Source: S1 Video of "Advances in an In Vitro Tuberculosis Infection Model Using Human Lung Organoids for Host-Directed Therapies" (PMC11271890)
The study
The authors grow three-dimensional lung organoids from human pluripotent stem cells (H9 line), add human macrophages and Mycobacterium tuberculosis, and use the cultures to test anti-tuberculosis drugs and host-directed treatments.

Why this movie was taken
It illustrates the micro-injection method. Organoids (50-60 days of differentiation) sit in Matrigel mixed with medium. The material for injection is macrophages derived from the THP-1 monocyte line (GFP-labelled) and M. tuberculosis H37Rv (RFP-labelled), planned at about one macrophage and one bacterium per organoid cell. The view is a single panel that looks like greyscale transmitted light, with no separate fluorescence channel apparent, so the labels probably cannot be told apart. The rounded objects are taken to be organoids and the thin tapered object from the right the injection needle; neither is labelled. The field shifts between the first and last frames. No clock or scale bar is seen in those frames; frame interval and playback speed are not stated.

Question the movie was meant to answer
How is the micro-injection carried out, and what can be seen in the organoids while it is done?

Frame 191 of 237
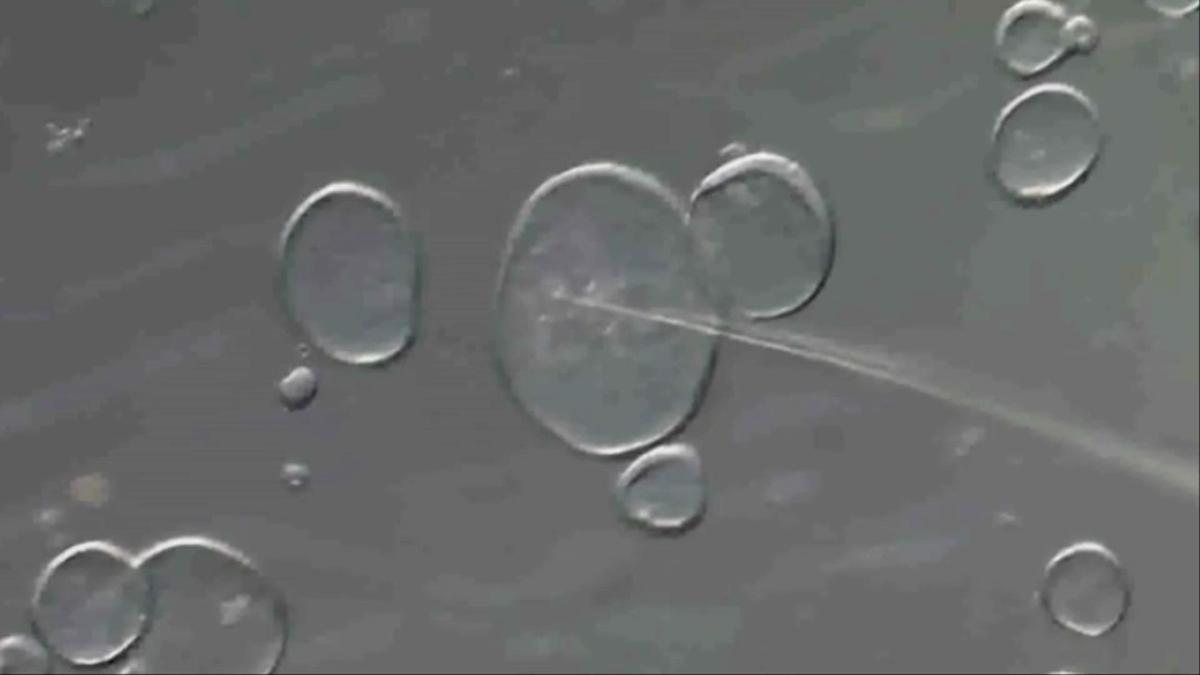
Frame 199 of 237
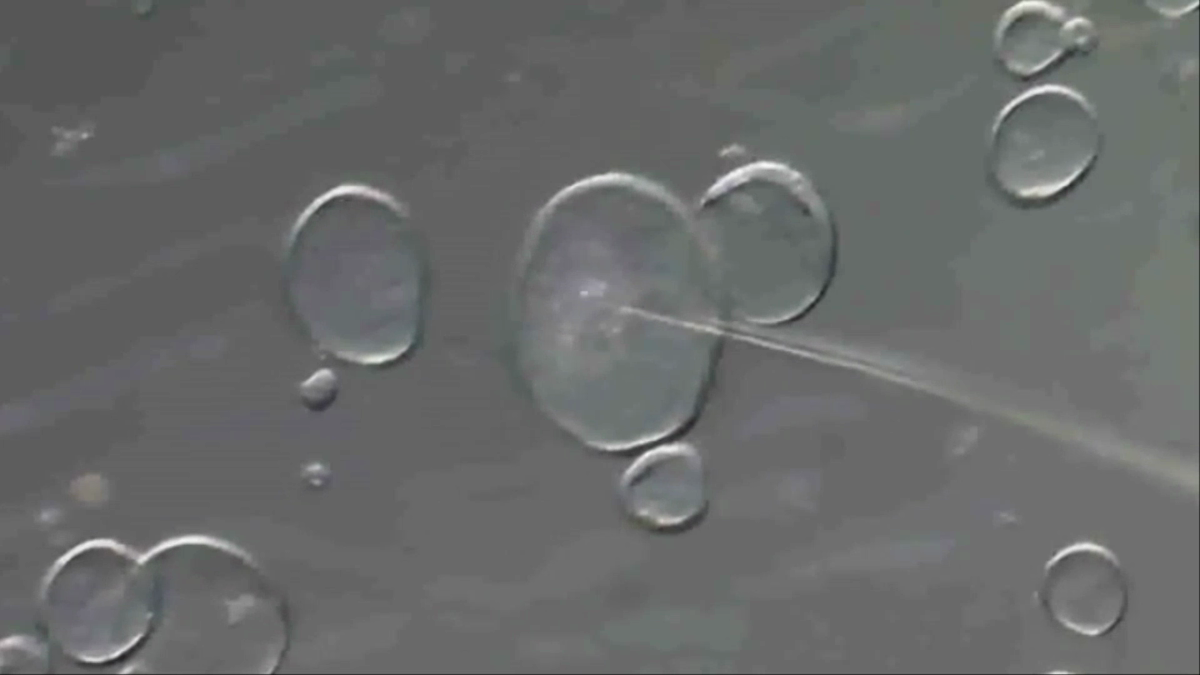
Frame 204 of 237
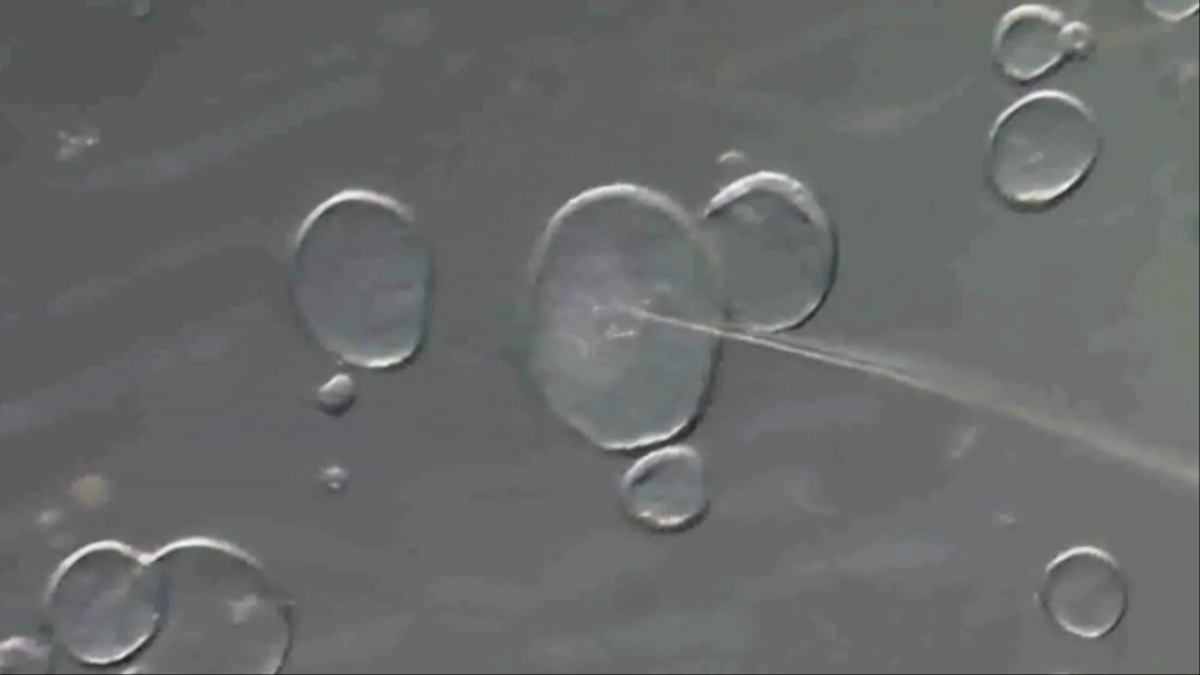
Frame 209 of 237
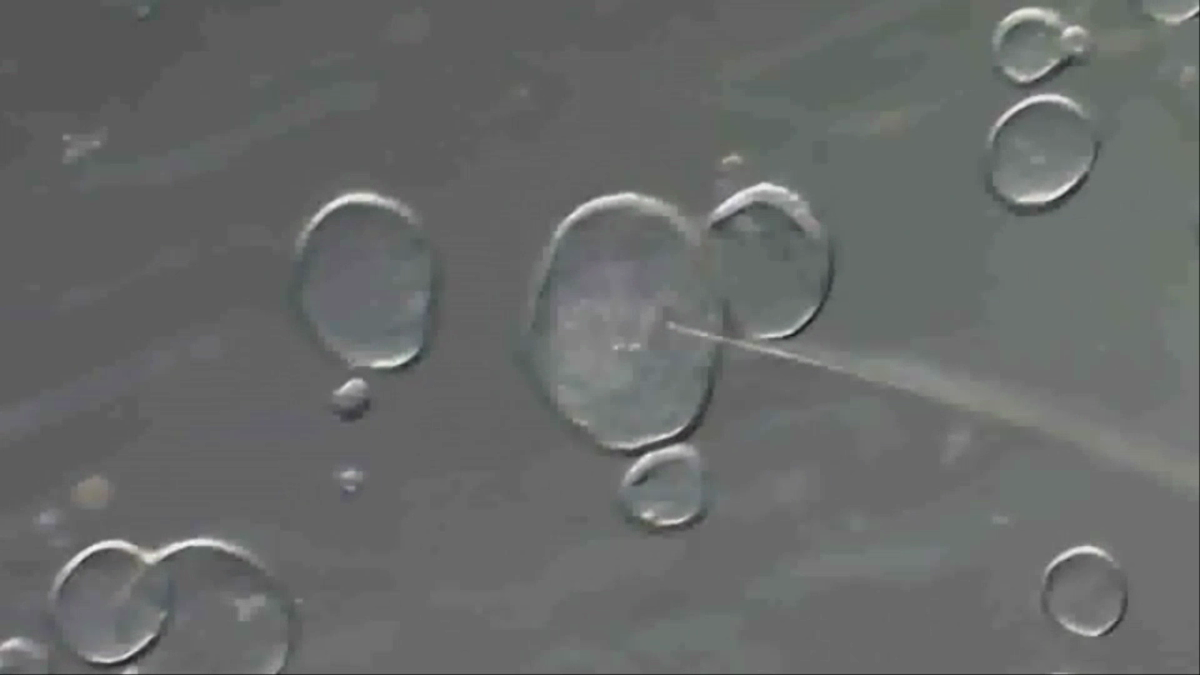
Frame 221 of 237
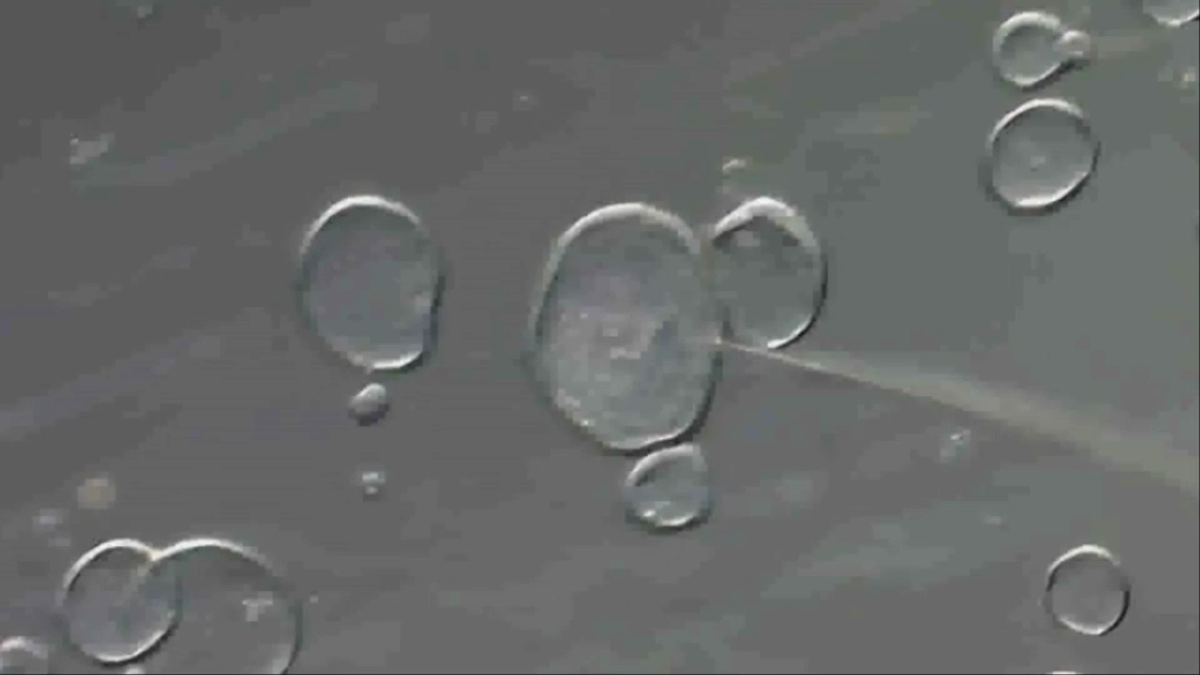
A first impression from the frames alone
The uninjected neighbour also deflates during withdrawal and ends narrower than it began. Seen: the neighbour's visible width, from the notch between the two cysts to its free wall, is similar at frames 1 and 191. It then falls in step with the injected cyst, to roughly a fifth below its starting width by frames 221-228, and its outline goes from nearly round to oval. Its length returns only to about its first value. The notes followed mainly length and missed this narrowing. Inference: the neighbour may have lost fluid, through a lumen shared with the injected cyst, a second puncture by the shaft running along its lower edge, or a common weak wall. Other explanations are release of a contact that was flattening it, more of it sliding beneath the injected cyst, or tilt. If real, the injected dose and the injury may not be confined to the targeted organoid.

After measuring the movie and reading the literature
Uninjected neighbouring organoid shrinks as needle withdraws
In one filmed injection, the organoid pressed against the injected one swelled in outline as the needle went in, shrank as it came out, and ended narrower than in the first frame; most of the change follows needle depth, so squeezing by the moving needle and gel is more likely than a leak, but a leak cannot be ruled out.

A needle enters a large cystic lung organoid that has a smaller organoid pressed against it on the needle side. The first reader saw the smaller one shrink as the needle came out and end narrower than it began. This is one neighbour in one injection, and no other movie exists. Volume, fluid exchange and recovery after full removal cannot be tested in it.

The narrowing is there. The neighbour's free outline is 129 px wide at the start, 143 at its widest, 137 just before withdrawal, 115 at frames 221-228 and 110 at 229-232. That is 11-16% below the start depending on the measure; a fifth fits the fall from the peak. Two of two measured isolated cysts lose about 4% of area during withdrawal, against 27% for the neighbour, so a field-wide focus or scale change is not the main cause.

The first reader missed that the neighbour first grows, by about 20% in fitted area, as the injected cyst grows by about 30%. It is not flattened when its partner is large, and the fitted overlap hardly changes, which speaks against release of contact or sliding beneath.

Its size mostly follows needle depth. During a partial pull-back around frame 105 it shrank by 6%, then recovered to within 1%. Because the movie opens with the tip already inside, frame 1 is not a resting baseline. Distant cysts also move apart and then together (695, 710, 680 px). I infer that needle drag on the gel and the attached pair is the likeliest cause, at about 55%.

Several measurements go against this. With the tip read by hand at equal depth, the neighbour is 0-5% smaller in fitted area and 3-6% narrower on the way out, while the injected cyst is about equal. Height falls as well as width. After frame 209 the neighbour loses 14% and the injected cyst 7%, and the tip then lies over the neighbour's lower rim with a bright V, which may be a second puncture or only a projection. It has not recovered when the movie ends. Depth also goes together with injection pressure, so a shared lumen would give much the same curve; the neighbour's interior does not brighten as the injected lumen does, but clear fluid would not show.

The paper's passages on injection, its Methods and Figs 1-6 do not describe this. The nearest paper opened reports size change only in the punctured organoid (PMC8779378). What is left as new is a single touching neighbour that changes size too, for a cause not yet known. A z-stack before entry and after full removal, with tracer in the injected lumen, would decide.

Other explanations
1. Second puncture or tear of the neighbour by the shaft, with fluid loss: about 17%. FOR: the shaft passes within a few px of its lower edge; at 228-236 the tip lies over its lower rim with a bright V; from f208-210 to f226-228 it loses 14% of fitted area and the injected cyst 7%; both axes shrink; the matched-depth shortfall of 0-6%. AGAINST: the crossing is a projection; most loss precedes the tip reaching the rim; the pull-back fall reversed.

2. Shared lumen or leaky common wall: about 12%. FOR: both cysts grow, dip at the pull-back, recover and shrink together, as shared pressure would give. AGAINST: neighbour brightness is flat (0.398, 0.409, 0.403 at f1-5, f187-191, f224-228) while the injected lumen reaches 0.517; late sizes decouple. Clear fluid would not be seen. Test needed: tracer; cannot be run.

3. Tilt, rise or focus alone: about 13%. FOR: 2 of 2 isolated cysts fall 4%; the pair also shifts in the field. AGAINST: 27% in the neighbour. A local tilt is not excluded.

4. Release of a flattening contact, or sliding beneath: about 3%. AGAINST: the neighbour is wide when the injected cyst is large; overlap hardly changes (partly extrapolated).

Tracing artefact as the whole cause: rejected. A 7 px width jump near frame 52 is a tracing step; the fall after 191 shows in width, height, fitted area and by eye.

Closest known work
NEAREST: PMC8779378 (opened), perfused human intestinal organoids. A punctured organoid that fails to seal decreases in diameter; injection and withdrawal expand and relax it. Same: needle and flow change organoid size. Differs: only the punctured organoid is described in the passages read. Left as new: the same in-and-out size change in a touching organoid, in one event, cause unknown.

PMC12238380 (opened): inflating MDCK cysts with two lumens through a micropipette fuses the lumens within minutes. Same: pressure can open a route between lumens. Differs: two lumens in one cyst, no withdrawal.

PMC7376018 (opened): needles strain and displace tissue phantoms by friction, and cannula retraction pulls the surroundings. Same: the favoured mechanism. Differs: no organoids.

PMC10449475 and PMC7657587 (passages opened): microinjected airway and intestinal organoids; no neighbour effect in the passages found. PMC8097322 (abstract only): airway organoids fuse to a continuous lumen.

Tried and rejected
The first tip tracker was wrong in some frames (e.g. 101, 213); tips near the ends were re-read by hand. This overturned my earlier statement that sizes agree within 1% at matched depth: the shortfall is 0-5% in fitted area and 3-6% in visible width. The first injected-cyst trace failed and was replaced. The trace of the small cyst below was too noisy. The lower-right control was not used after frame 204, and control traces fail near the final stage move. Frame differences show a refresh about every 12 frames and a stage move from about 229, no cut.

